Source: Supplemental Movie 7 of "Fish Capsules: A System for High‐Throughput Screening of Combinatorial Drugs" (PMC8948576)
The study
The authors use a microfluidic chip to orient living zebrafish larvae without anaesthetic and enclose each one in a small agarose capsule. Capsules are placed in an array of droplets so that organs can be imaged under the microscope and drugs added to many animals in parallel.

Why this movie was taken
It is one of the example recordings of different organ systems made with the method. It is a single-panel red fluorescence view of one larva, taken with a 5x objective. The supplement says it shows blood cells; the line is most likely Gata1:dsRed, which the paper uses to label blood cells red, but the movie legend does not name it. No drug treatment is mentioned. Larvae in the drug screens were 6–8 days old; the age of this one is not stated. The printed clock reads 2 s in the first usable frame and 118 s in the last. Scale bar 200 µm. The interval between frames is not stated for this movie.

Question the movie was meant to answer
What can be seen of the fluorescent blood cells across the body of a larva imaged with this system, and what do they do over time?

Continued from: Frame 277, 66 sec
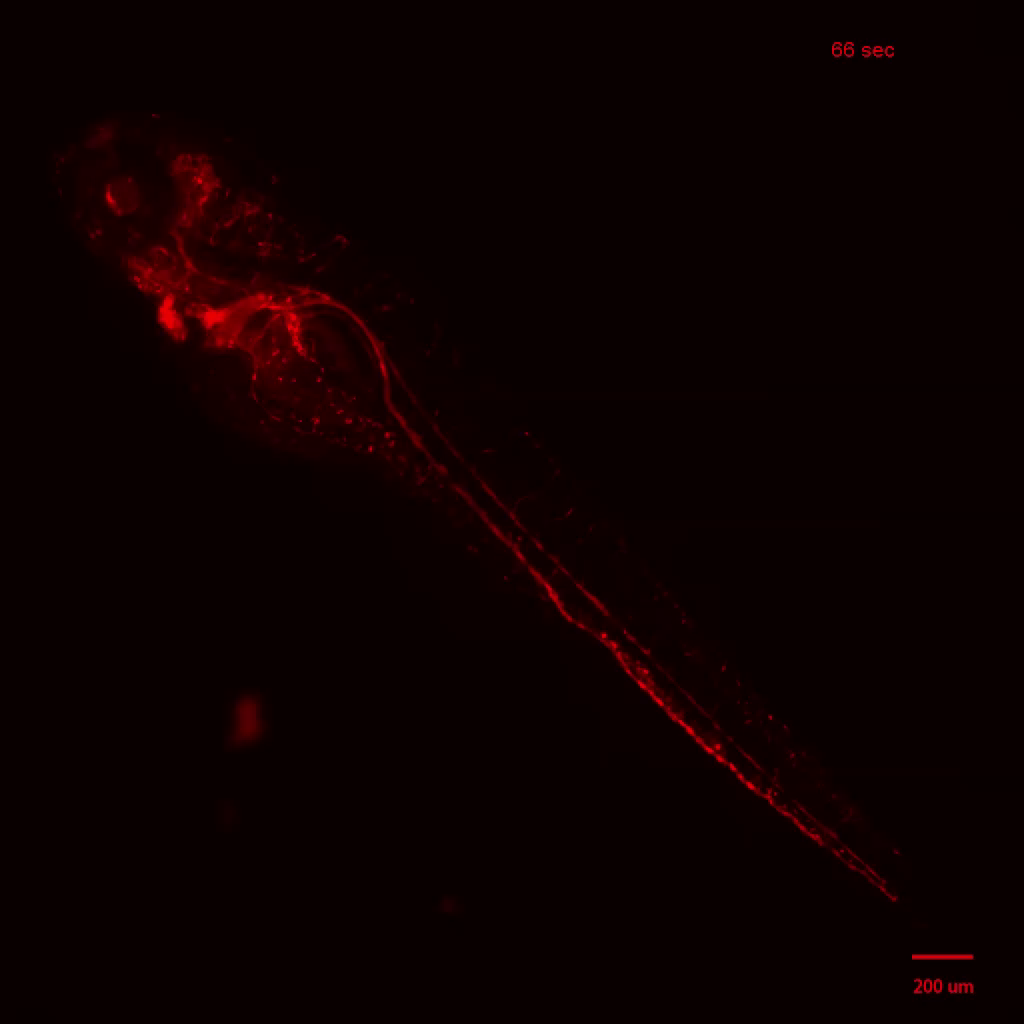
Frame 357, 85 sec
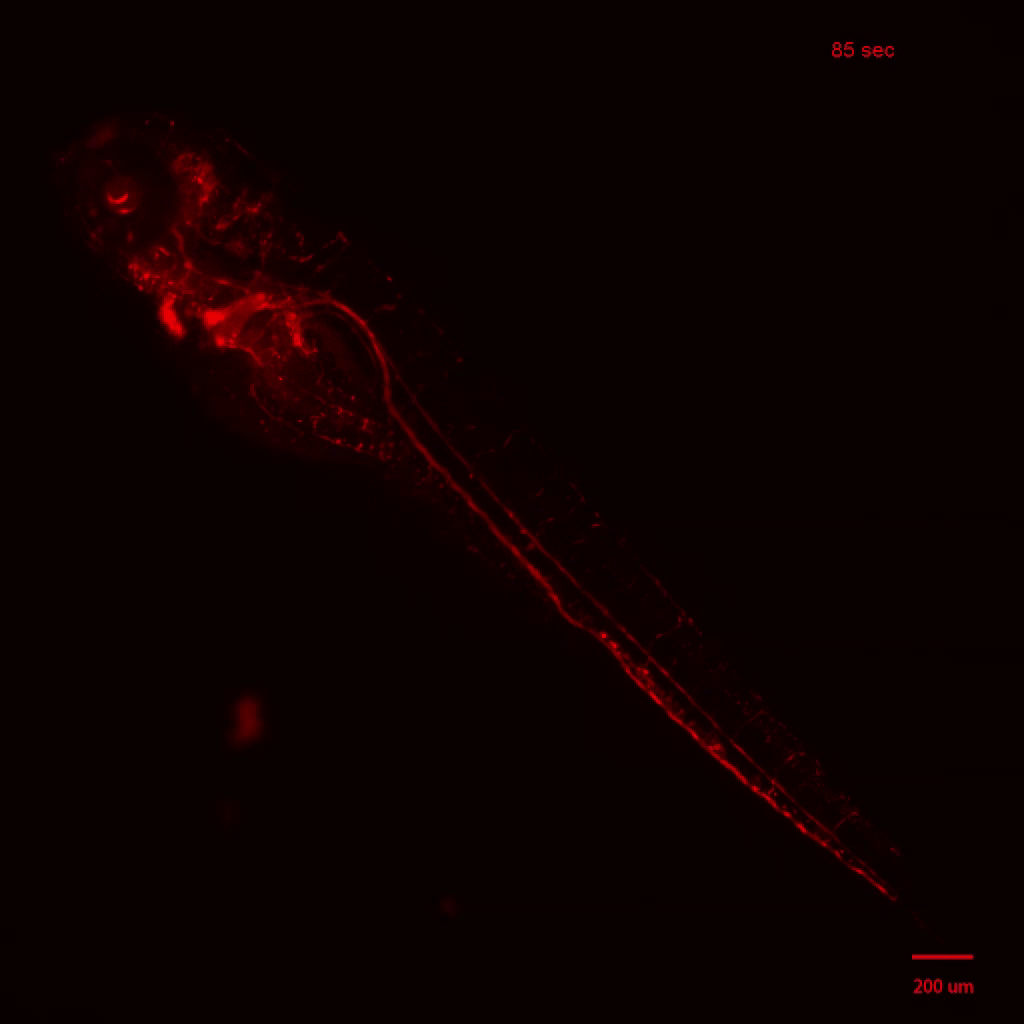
The larva is still perfused throughout, with no lasting loss of flow over these 19 seconds. The heart is in almost the same state as 19 s earlier: a compact, curved ventricle with a dark atrial gap behind it, gill arches reduced to spots and a beaded trunk aorta. Slow arterial cells beside a full ventricle fit the end of filling, just before ejection.

In the small vessels, more segmental and hindbrain branches now carry short trains of cells. In the tail, one bright cell or cluster lodges where a segmental vessel leaves the aorta from about 71 to 78 s, and the spot then gives way to a streak running into that branch. Cells in the neighbouring aorta keep passing, so this is a local hold-up, and it shows one way that flow to a single branch can become intermittent. Gut cells show their usual mixture of spots and short arcs, with no sign of a general change in speed.

A curved channel also stands out between the gut and the venous pool, probably gut blood draining toward the liver and heart. In the eye, two nested arcs replace the edge crescent; these changing shapes favour hyaloid cells seen through a distorting lens.

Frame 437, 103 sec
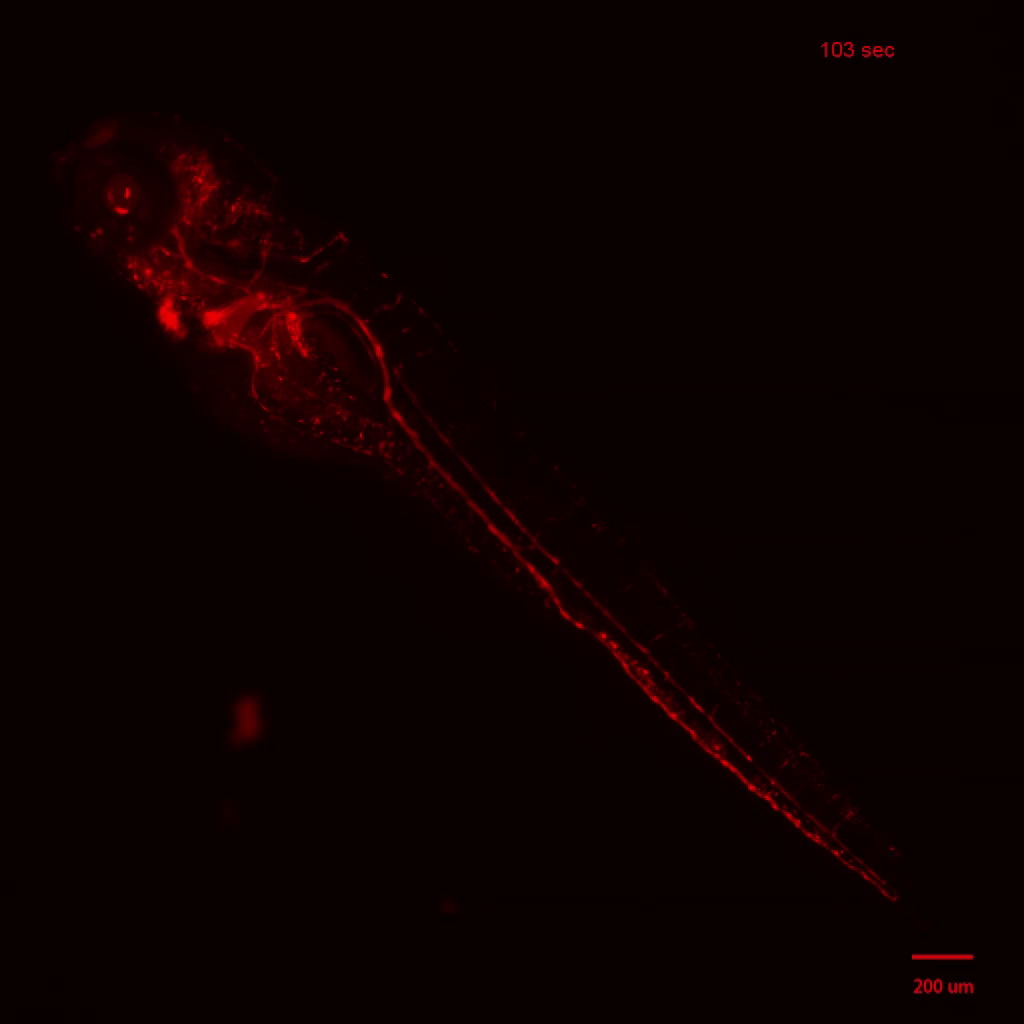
The larva keeps its whole circuit perfused over these 18 seconds, with no route lost, and the arteries help place the heart in its beat. The ventricle is again a compact, rounded pool with a dark gap behind it, while cells in the gill arches resolve as spots and the trunk and tail aorta are strongly beaded. When the ventricle is a diffuse, hooked outline, those arteries look smoother and the gill arches brighter. Slow arterial cells beside a full ventricle fit the end of filling, and fast arterial cells beside a thinned ventricle fit ejection. Sampling close to once per beat still prevents a direct heart rate.

Gut cells remain a mixture of separate spots and short arcs. The curved channel beside the gut persists, now narrower and better defined, and thin branches fan below the aortic arch region, probably intestinal or hepatic vessels. Lens patterns keep changing within seconds, again supporting moving hyaloid cells distorted by the lens.

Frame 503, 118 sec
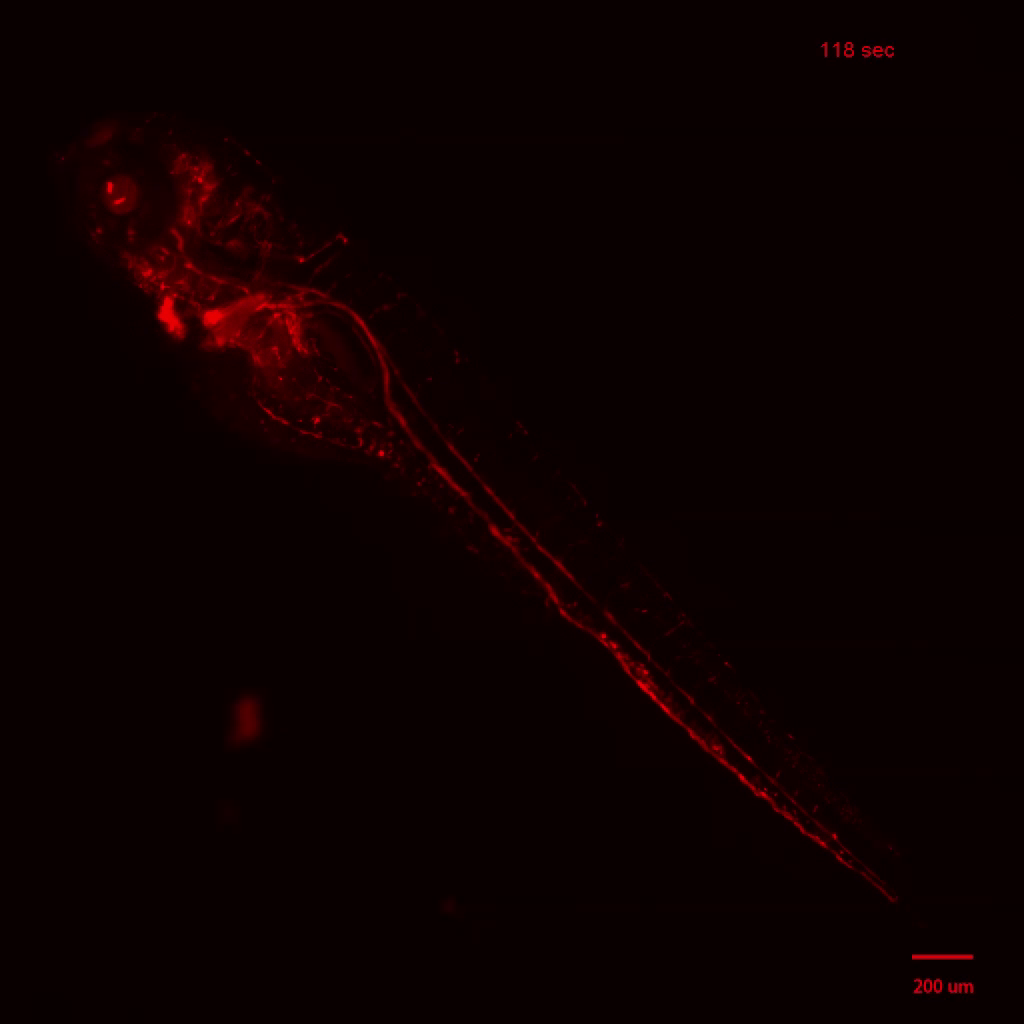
The larva keeps all its main routes perfused to the end of the recording. Across nearly two minutes, red cells change position within seconds and any hold-up of single cells is brief, so the circulation looks steady.

Over the last few seconds, the images go from a broad, dim-rimmed ventricle through a phase with the atrial gap filled and bridged to the venous pool, then to a compact ventricle with the gap dark. With about one image per beat, these states come from different beats, and their order on screen is probably the reverse of the real one. The gill arches are brightest when the ventricle is only a curved rim and fade to spots when it is compact, while the tail aorta becomes strongly beaded. This again pairs a full ventricle with slow arterial cells, and a thinned one with ejection.

Beside the gut, the curved channel briefly joined the ventral belly arc, then lost cells from its upper part while the lower part stayed occupied. The course fits a subintestinal vein, which in zebrafish drains into the liver [PMC4689221], although flow direction is unresolved here.

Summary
The larva keeps its blood moving through a closed circuit from 2 to 118 s. Known zebrafish anatomy supplies the route: ventricle, gill arches, dorsal aorta, tail, then veins back to the heart. In this movie, the aorta and axial vein stay filled while red cells occupy brain, segmental, eye and gut branches intermittently. The heart alternates between two extremes: a compact, full ventricle with an empty atrial gap behind it (26, 66, 85, 103 and 118 s), and a nearly empty ventricle with a filled atrium joined to the venous pool (4–5 s). When the ventricle is full, the gill arches are dim and spotted and the trunk aorta is beaded, so arterial cells are slow. When it is part-filled, the arches are about 20% brighter and the aorta is smooth, which fits ejection.

The movie holds only about 2.5 separate images per second, close to one per heartbeat. The ventricular cycle visible in the kymograph is therefore stroboscopic, with about twice as many bright episodes in the last 30 s as in the first. Body position is steady throughout, which argues against movement as the cause of changing capillary occupancy; some apparent losses of faint cells come from periodically soft video frames.

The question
Partly. The movie clearly shows where fluorescent blood cells can be followed: heart, gill arches, aorta, axial vein, brain, eye, segmental vessels and gut (5, 26, 85 and 118 s). It also shows that cells redistribute within seconds, that arterial flow follows the heart's state, and that no main route is lost over two minutes. It does not give heart rate directly, flow speed or, in most vessels, direction: cells and beats are undersampled. Gut cells show no clear change in speed, and some belly spots stay fixed and may not be circulating cells. The marker's identity is inferred, and one larva without a control cannot show whether encapsulation affects circulation.

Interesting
First, the order of heart states on screen is probably reversed. Read forward, the arteries would run fastest while the ventricle fills; read backward, they run fastest while it ejects and the atrium refills. Reversal means a heart slightly slower than the sampling, about 2.4 beats per second at first and 2.2–2.3 later, so the shortening of the visible cycle from about 8–10 s to 4 s would be a slight slowing and not a quickening. Reported control rates at 5–7 days are higher, about 190 per minute [PMC11413934], so temperature and age matter. I am moderately confident of the order, and less so of the rates, since an irregular image interval could mimic the change. Recording above 50 frames per second, with timestamps, would settle it.

Second, bright beads persist in the front of the tail vein (2–118 s), possibly erythroid cells resident in the caudal hematopoietic tissue. A cell also lodged for about 8 s (71–78 s) where a segmental vessel leaves the tail aorta. I am moderately confident that the persistent beads are resident cells; trapped cells are an alternative. Higher magnification with an endothelial reporter, and photoconversion of single beads, would test residence.

Third, lens patterns change between crescent, line, paired spots and whole-disc flares, and do not follow the heart cycle, probably because hyaloid cells are distorted by the lens. I am moderately confident; confocal imaging with labelled hyaloid vessels would separate vessel route from optics.

